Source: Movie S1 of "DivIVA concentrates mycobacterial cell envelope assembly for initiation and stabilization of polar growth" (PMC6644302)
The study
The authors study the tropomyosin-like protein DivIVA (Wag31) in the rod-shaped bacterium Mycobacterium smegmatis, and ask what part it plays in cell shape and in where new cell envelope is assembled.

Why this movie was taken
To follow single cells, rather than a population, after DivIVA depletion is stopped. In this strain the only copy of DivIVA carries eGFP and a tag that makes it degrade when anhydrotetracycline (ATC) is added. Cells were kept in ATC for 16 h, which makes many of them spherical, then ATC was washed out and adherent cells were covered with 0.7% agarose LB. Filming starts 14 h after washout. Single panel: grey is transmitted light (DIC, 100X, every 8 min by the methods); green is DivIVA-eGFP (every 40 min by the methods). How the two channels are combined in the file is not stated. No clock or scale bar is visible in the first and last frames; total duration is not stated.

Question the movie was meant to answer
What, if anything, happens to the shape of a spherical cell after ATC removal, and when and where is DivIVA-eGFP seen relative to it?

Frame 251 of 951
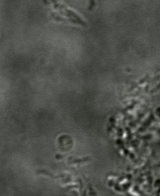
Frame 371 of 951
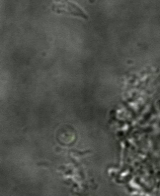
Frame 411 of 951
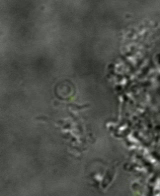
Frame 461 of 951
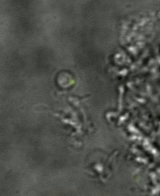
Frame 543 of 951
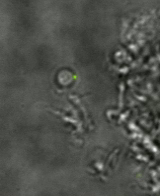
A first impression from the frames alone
DivIVA seems to coarsen from a cell-wide haze through a broad crescent to one compact focus on a cell with no evident pole. Frames: the first DivIVA-eGFP signal on the sphere covers much of the cell. It is possible but doubtful at the 251 exposure and clear as haze by about 299-301. It is then a broad, one-sided patch or crescent (326-371), a focus (408), and a small bright spot (516-543). The outline stays round while this happens, and the haze is no longer evident once the focus is bright. Knowledge: DivIVA self-associates and tends to prefer strongly curved membrane, and a smooth sphere offers no such site. Inference: a nucleation-and-coarsening process, in which one assembly drains a shared pool, could create a pole without geometric guidance. A hidden landmark is the main alternative, such as a relic of the old pole or a wall defect on that side. Focus changes near 299 and 461 could imitate some of the sharpening.

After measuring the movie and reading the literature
Scattered polarity protein gathers into one growth spot
In one round bacterium regaining its polarity protein DivIVA, faint signal spread over the cell is followed by one bright spot from which a rod grows, as the paper itself states; shifting focus exaggerates the sharpening, and the movie does not show the spot forming by draining the spread-out pool.

What is missing comes first. There is one cell, no second movie, no z-stack and no label for the old poles. A falling diffuse pool could not be measured, and a defocus test came out partly against real sharpening.

The reader saw DivIVA return to a round, DivIVA-depleted mycobacterium as haze, then a crescent, then one bright focus. In this one cell the order broad-to-compact holds. Green is renewed only about every 50 file frames, 40 min, so it rests on six exposures. From 251 to 501 the half-maximum area shrinks from 214 to 16 px, the share of green near the peak rises from 0.38 to 0.89, and the peak rises from 2.8 to 68 units. Haze at 251 is close to codec block level; at 301 the signal is sound. A definite side is measurable only from 401, so the crescent stage is weak. The rod later grows out at the spot.

The mechanism is less secure. The DIC rim turns from bright (+31 at 201) to dark (-14 at 401), so the focal plane crossed the cell as the signal sharpened. Exposures 251, 301 and 351 can be fitted as the later spot blurred by 5.75, 3.75 and 2.5 px at nearly constant amount (0.48, 0.43, 0.45), which is what refocusing a single off-plane patch would give. Against that, area halves between 301 and 351 at almost unchanged rim contrast, the fits are imperfect, and total green rises 3.7-fold by 501. I put real condensation as a main part at about 60% and refocusing as the main cause at about 35%.

Drainage of a shared pool is not shown. The apparent fall in haze is within the colour step of the codec and the level reads high again at 651-701. The signal at 251 could supply at most about 30% of the 501 focus if display is near linear, and six of six exposures show a single maximum, so no competition was seen. Whether the site is random or an old landmark is untested.

The paper reports the finding in words: the protein 'first appeared dispersed throughout the cell ... then coalesced into a single focus', with a pole protruding there, and argues that negative curvature may not be required. Fig. 2f shows the stages and Fig. S2 foci on smooth spheroplasts. Self-assembly and nucleation of DivIVA are discussed for Corynebacterium and Streptomyces. What is left as new is a hypothesis this movie cannot test, so I score it low.

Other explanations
1. Refocusing of one off-plane patch of roughly constant amount. For: DIC rim reverses across the interval; 251-351 fit as the later spot blurred by a falling sigma with amount 0.43-0.48; 351 to 401 total is nearly flat (996, 1053) while the peak doubles. Against: tightening at near-constant rim contrast from 301 to 351; imperfect fits; total rising 3.7-fold from 251 to 501. A later focus change (rim -17 at 571 to 0 at 901) hardly blurs the spot (Rg 1.8-2.2), but never returns to the bright-rim state, so it is a weak control. About 35% that this is the main cause of the apparent sharpening.
2. Hidden landmark (old-pole relic, wall defect, residual DivIVA). Not testable here; about 40%; compatible with the best explanation.
3. Codec artefact for the earliest haze. About 50% for 251; under 5% from 301 on.
4. Bleaching removing the haze. Against: total green rises throughout; under 5%.

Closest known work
Nearest: PMC6644302 (source, opened): states the same sequence for this very movie. Left as new: only the measurements and the untested drainage idea.
PMC3297577 (opened by passages): Streptomyces DivIVA foci arise mainly by splitting from tip foci, with spontaneous nucleation above a cytoplasmic threshold modelled for overexpression. Same family and nucleation idea; there a pole already exists.
PMC12393619 (opened by passages): C. glutamicum Wag31 depletion gives coccoid cells; the coiled-coil domain alone makes single random spots; self-interaction proposed to drive accumulation, curvature of little influence. No haze-to-focus series in the passages read.
PMC12585849 (opened by passages): DivIVA variants form one or a few foci in L-forms; still z-stacks.
PMC7340271 (abstract opening only): Wag31 self-assembly structure.

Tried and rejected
Automatic circle tracking failed after frame 391 (stage jump of about 40 px); those values in a check were discarded and re-measured with supplied positions. Fall of the diffuse pool: rejected as evidence, below the chroma step. A 12-15 unit spot in the lower clump (451-851) survives compression but is too bright to test the haze. Spot shift at 411-449: held green over moving DIC. Early sidedness at 301: not robust to a 2 px centre error, so my first statement that it was off-centre from 301 is withdrawn. Defocus simulation lowered my estimate for real condensation from 75% to 60%.

